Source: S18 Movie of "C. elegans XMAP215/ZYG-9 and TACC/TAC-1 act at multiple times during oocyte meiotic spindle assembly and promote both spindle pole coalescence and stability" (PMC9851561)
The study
The authors film oocytes inside whole, immobilised C. elegans worms. They use fast-acting temperature-sensitive mutations, with function at 15°C and loss of function at 26°C, to switch ZYG-9 or TAC-1 (regulators of microtubule stability) off or on at chosen times in meiosis. These oocytes have no centrosomes.

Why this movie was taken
It is one of the downshift experiments. A tac-1(or455ts) oocyte is kept at 26°C, then shifted to 15°C during the multipolar stage of meiosis I. A green sphere in the corner marks the downshift. GFP::ASPM-1 (cyan) marks spindle poles; mCherry::H2B (magenta) marks chromosomes. Single panel, spinning disk confocal, shown as a 3D Imaris view of 20 µm stacks taken every 10 s, played at 5 frames per second. It runs from nuclear envelope breakdown to the onset of spindle shortening. No clock is printed. Scale bar 1 µm.

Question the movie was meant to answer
How does the spindle pole marker behave around the chromosomes before and after TAC-1 function is restored?

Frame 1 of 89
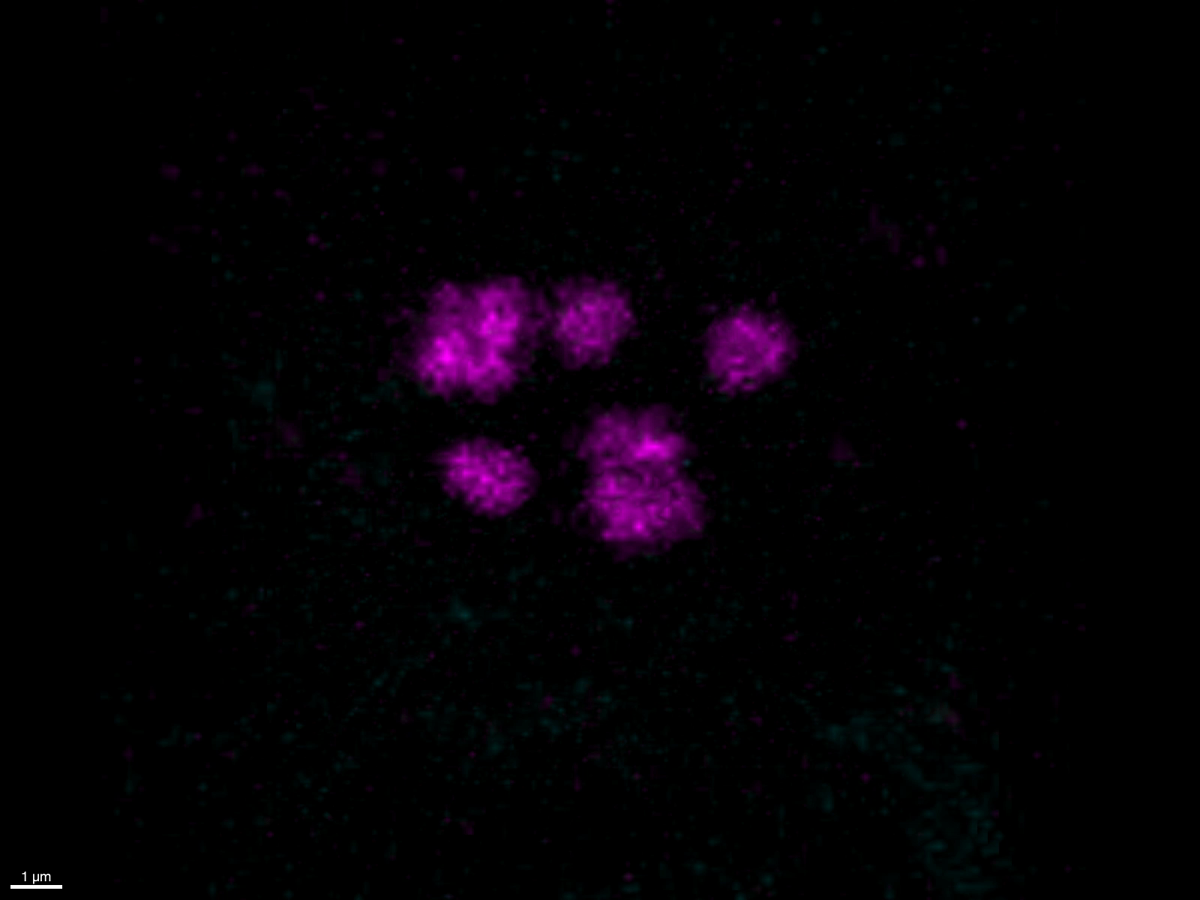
The system is a C. elegans oocyte entering meiosis I, where six bivalents (paired homologues held together by crossovers) must be gathered into a two-poled spindle without centrosomes. In normal oocytes, microtubules first form a cage-like network just inside the disassembling nuclear envelope. Small foci of the pole protein ASPM-1 then appear and coalesce through a multipolar stage into two poles, and the bipolar spindle later shortens before anaphase. TAC-1, a TACC-family protein, works with ZYG-9, the XMAP215 relative, to regulate microtubule stability during this assembly. Here the temperature-sensitive TAC-1 should be inactive at 26°C, and the downshift will restore it at the multipolar stage, testing whether pole organisation can still be corrected that late.

The oocyte is at about nuclear envelope breakdown and has no recognisable spindle yet. Its mCherry::H2B-labelled bivalents are compact and scattered over roughly 7 µm, some as separate bodies and others touching or overlapping in this projection, so they have not been drawn into a common array. GFP::ASPM-1 is only faint and diffuse around them, with no definite focus, which suggests that pole assembly has not begun. No downshift marker is present, so TAC-1 is presumably still off.

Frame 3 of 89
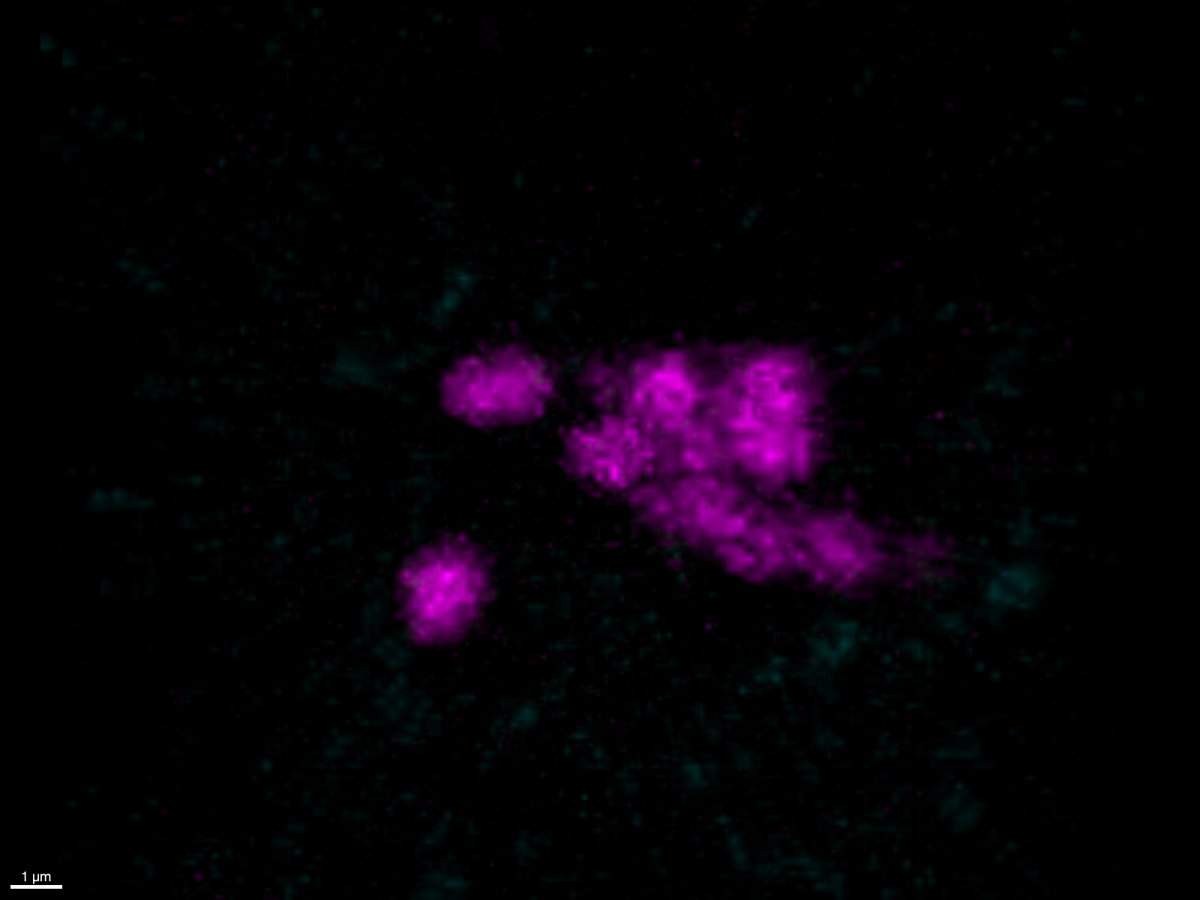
The oocyte still has no spindle poles 20 s later. GFP::ASPM-1 remains in faint, scattered patches, some micrometres away from the bivalents, and none persists at one site or brightens into a focus. Any early microtubule network would not be visible here, because tubulin is unlabelled.

The bivalents change their apparent arrangement at each time point, first appearing as fewer, partly superimposed bodies and then as a crowded group with two bodies apart. This is probably not congression: micrometre-scale shifts within 10 s, without any organised poles, fit better with the whole oocyte or its nuclear region being moved and turned. In C. elegans, gonadal sheath contractions push on the oocyte around ovulation, so they are a plausible cause. The stretched, smeared H2B outlines probably reflect movement while the stack was collected, rather than stretched or fused chromosomes. With no downshift marker yet, none of this can be credited to restored TAC-1.

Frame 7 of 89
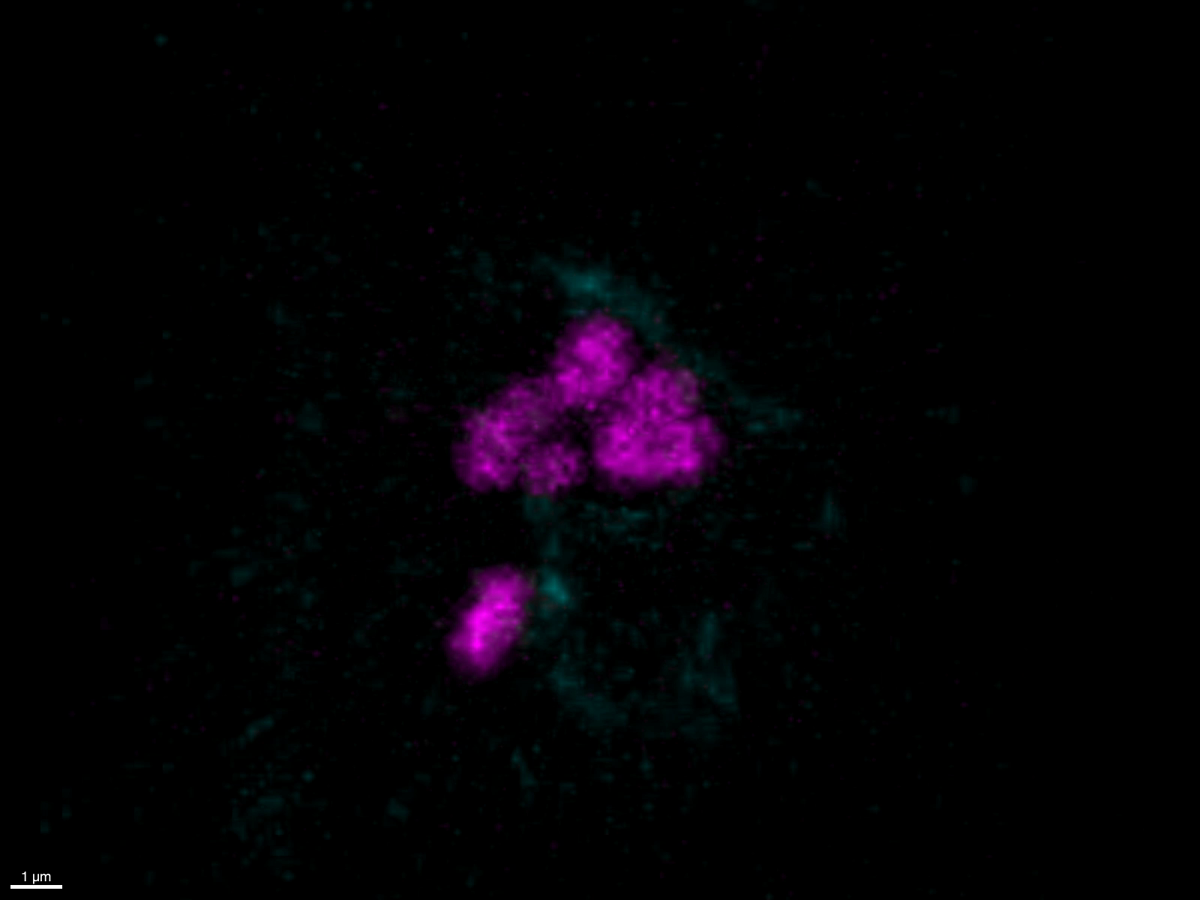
The oocyte has begun to gather ASPM-1 onto larger structures around its chromosomes, the first sign of spindle assembly here. A faint ASPM-1 band appears next to the bivalents within 10 s and persists through the interval, now skirting the main group over several micrometres. Weaker strands and patches later appear on the opposite side, one beside the lone bivalent. In control oocytes ASPM-1 first lies along the microtubules of the peripheral cage and only later becomes confined to foci (PMC7328010), so this probably marks bundles of that early network, but tubulin is unlabelled. None of these structures is yet a compact pole.

The H2B outlines are now sharper, and six bodies can be separated midway, supporting the view that the earlier smear was motion. Five bivalents then come to lie closer together while one stays apart. New microtubules may be drawing them in, but rotation of the group could give the same projected change. TAC-1 should still be inactive, as no downshift marker is present, so this initial ASPM-1 recruitment apparently does not need its full function.

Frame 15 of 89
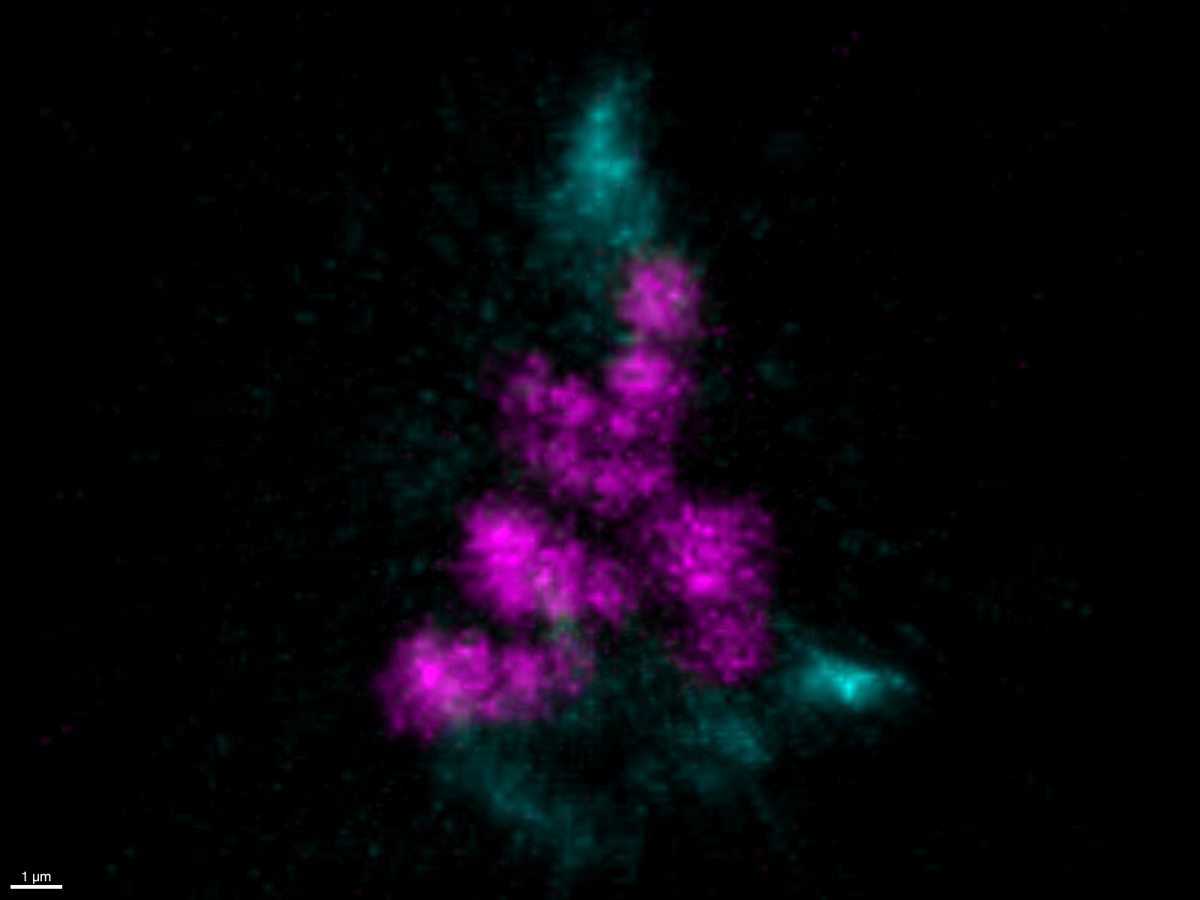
The oocyte has moved from a loose peripheral network to a multipolar spindle. ASPM-1 has gathered into at least three separate sites around the bivalents, probably where microtubule minus ends are being bundled and focused. The first band thickens into a cap and then tapers into a cone beyond one end of the chromosome group. A small spot appears to one side by about 30 s into the interval and grows into the brightest, most compact focus, for a time trailing an ASPM-1 strand toward the bivalents. A third site, at the opposite end from the cone, stays diffuse. With no downshift marker yet, ASPM-1 clustering apparently proceeds with TAC-1 impaired.

The bivalents now spread between these sites instead of sitting in one plate. Competing poles may be pulling them along different axes, though rotation could contribute. The enlarged, seemingly extra H2B bodies at the end more likely reflect movement during the stack than separated homologues.

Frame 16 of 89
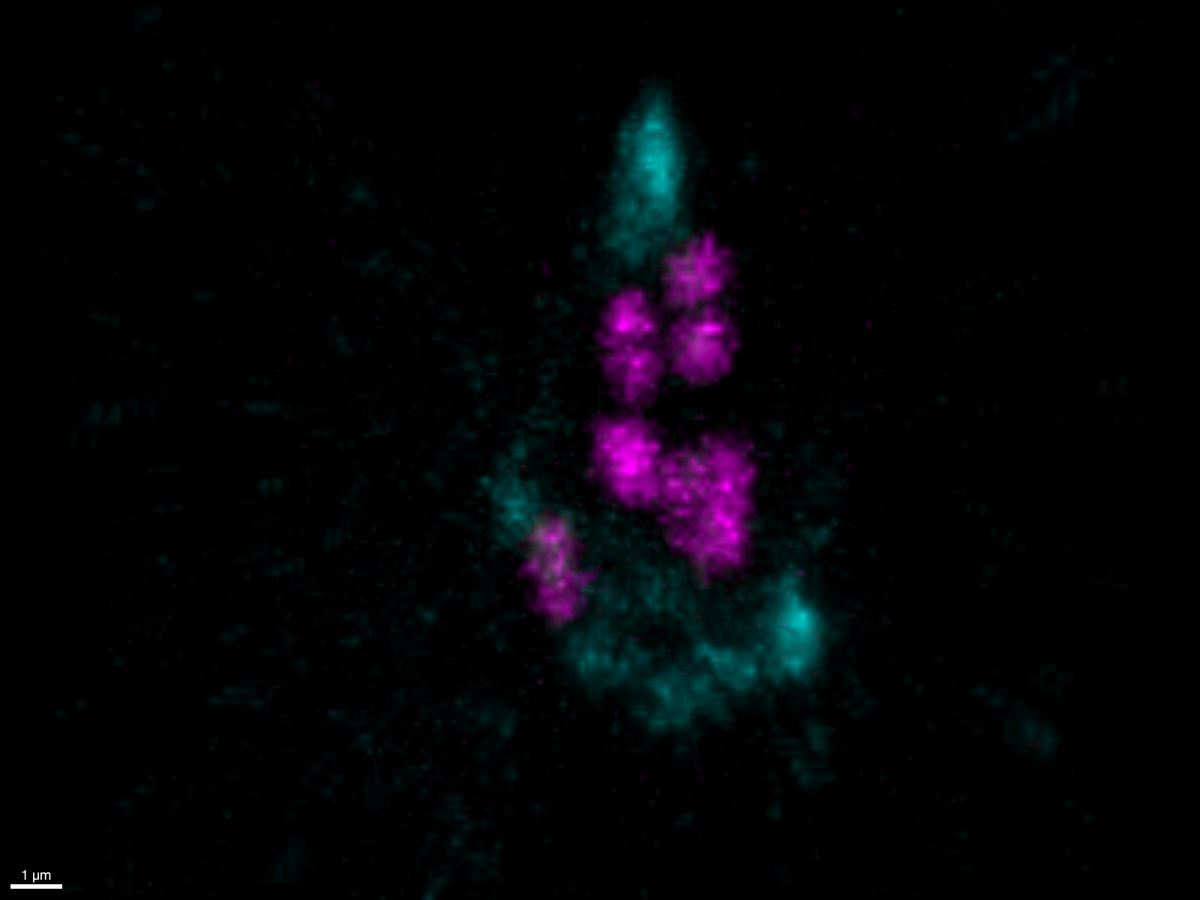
The spindle is still multipolar, and its pole material remains in unequal masses that have not resolved into two poles. ASPM-1 keeps a tapered cone at one end of the chromosomes. At the other end, the diffuse material now forms a ragged arc that runs into the side focus, so these two sites may be parts of one broad, poorly focused pole region. The arc could reflect bundles being drawn together, but a turn of the spindle could also bring them into line in one 10 s step. A weaker ASPM-1 patch lies beside the outlying bivalent, which may be held by its own microtubule bundle.

The H2B bodies are compact again, and some are two-lobed, as expected for bivalents. This supports the earlier view that their enlargement was motion during the stack, not separation of homologues. Most bivalents lie strung out between the cone and the arc, not aligned across the spindle. With no downshift marker, TAC-1 is presumably still impaired.

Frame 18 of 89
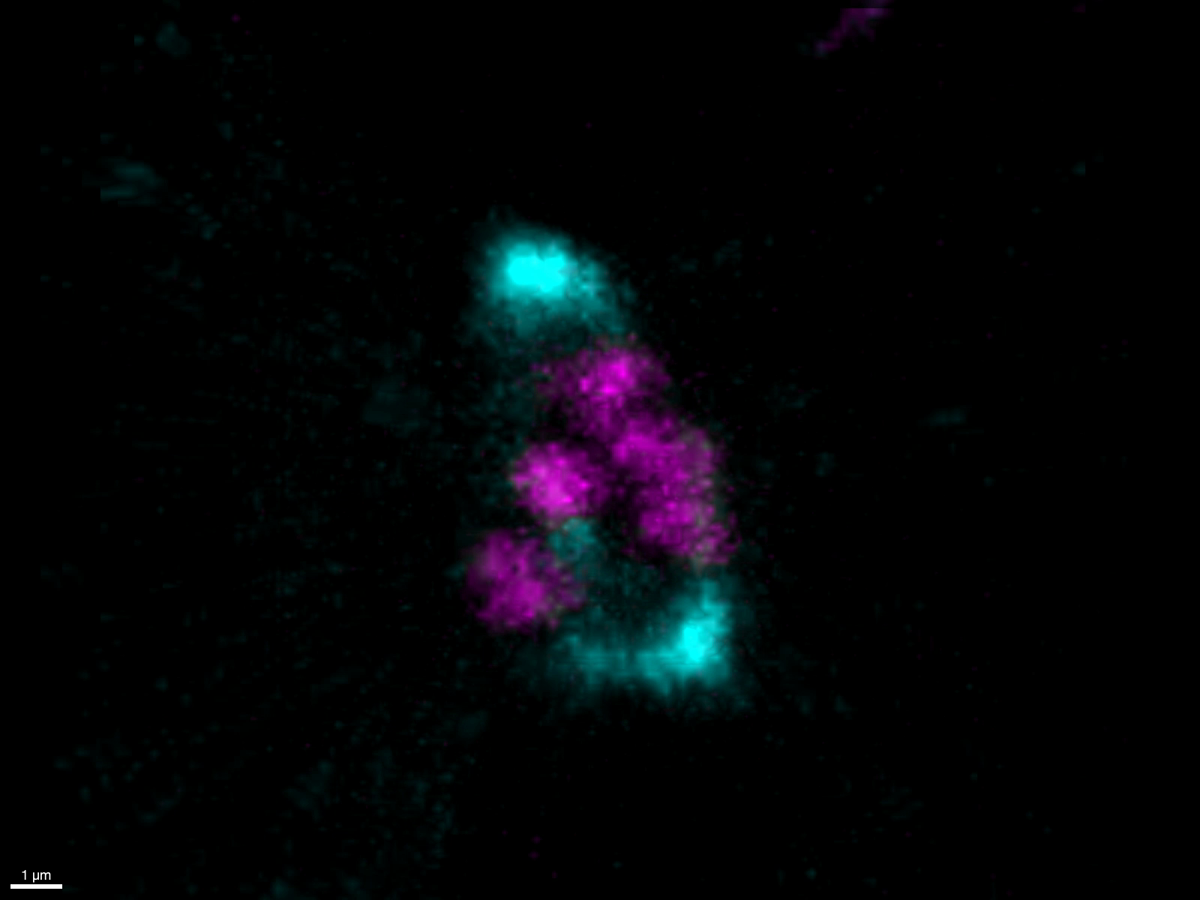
The spindle is still multipolar, but its ASPM-1 is becoming concentrated at fewer sites. Ten seconds in, the ragged arc is a nearly continuous band that curves around one side of the chromosome group, taking in the outlying bivalent and extending past the bright side focus. This supports the idea that these sites belong to one broad pole region, probably bundles at the edge of the early microtubule network. By the next time point, the band is a shorter bar ending in that focus, and the opposite cone is a brighter, rounded cap. A weak patch remains between two bivalents.

Some of this may be real focusing, but the spindle has probably also tilted: its projected length drops from about 12 to 9 µm in 20 s, and the outlying bivalent changes from two-lobed to round, as if seen end-on. Foreshortening would also stack and brighten pole signal. The bivalents remain unaligned, and with no downshift marker, any focusing cannot be credited to restored TAC-1.

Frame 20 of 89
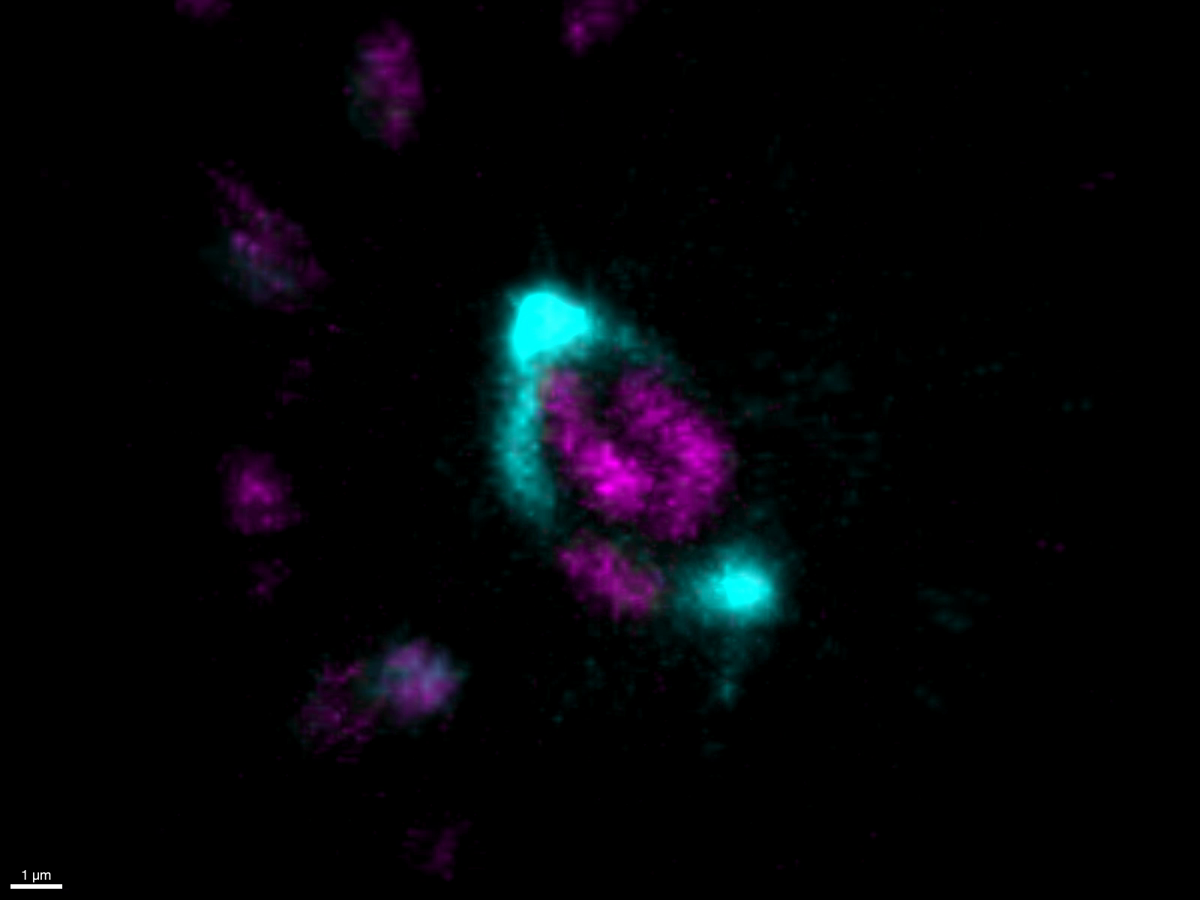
The spindle now has two dominant ASPM-1 poles, but it is not cleanly bipolar. The cap has become larger and brighter, and the opposite bar has contracted into a compact focus with a faint tail. A new strand of ASPM-1 runs from the cap down one flank of the chromosomes, beaded at first and then continuous, and ends near the outlying bivalent. It probably marks a peripheral microtubule bundle whose minus ends have not been gathered into a pole, though rotation could have brought it into view.

The projected distance between the two foci falls from about 8 to 6 µm, and the bivalents form a tighter, ring-like group with one still apart. Tilt probably contributes, so this is not evidence of pre-anaphase shortening.

The H2B bodies that appear around the spindle are too many and too sudden to be lost bivalents. They are probably sperm nuclei, as expected if the oocyte is entering the spermatheca. With no downshift marker yet, this pole focusing cannot be credited to restored TAC-1.

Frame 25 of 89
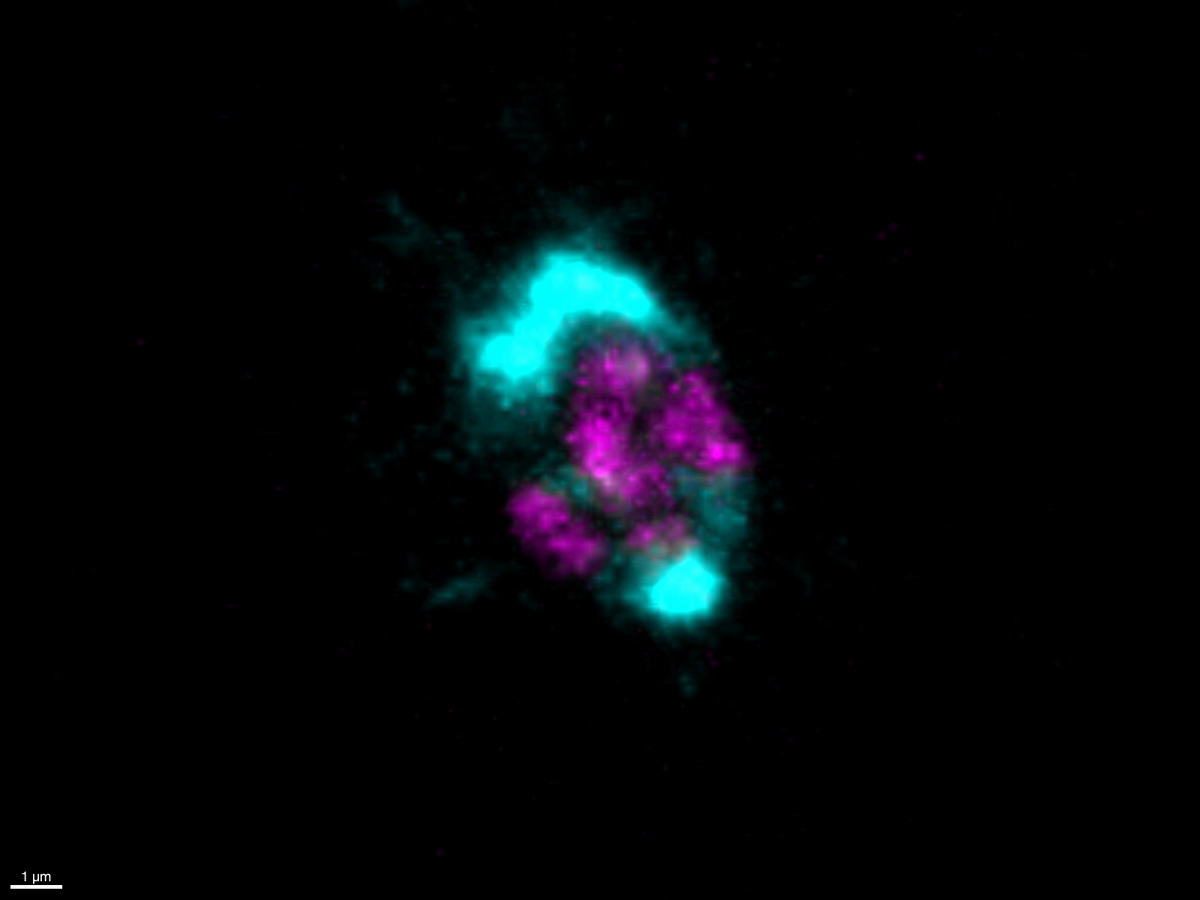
The spindle has folded its loose flank bundle into one pole, but that pole is broad rather than sharply focused. Over about 20 s the ASPM-1 strand beside the chromosomes shortens toward the cap as the cap widens into a crescent. Minus-end gathering, probably by motors such as dynein, would produce this, although rotation may contribute. The crescent persists, then develops two lobes in the latest time point, so it may contain two incompletely merged foci or be starting to split. One time point cannot tell these apart from tilt.

The opposite pole stays compact and becomes brighter, with fainter ASPM-1 between it and the nearby bivalents. Pole separation dips from about 6 to 4.6 µm and returns to about 5.8 µm, and the chromosome group contracts and expands with it, so this is probably a change in depth or tilt rather than shortening.

About six bivalents are now separable, spread from one pole to the other rather than aligned at an equator. With no downshift marker, this lopsided organisation still reflects impaired TAC-1, which evidently permits coalescence without guaranteeing tight focusing.

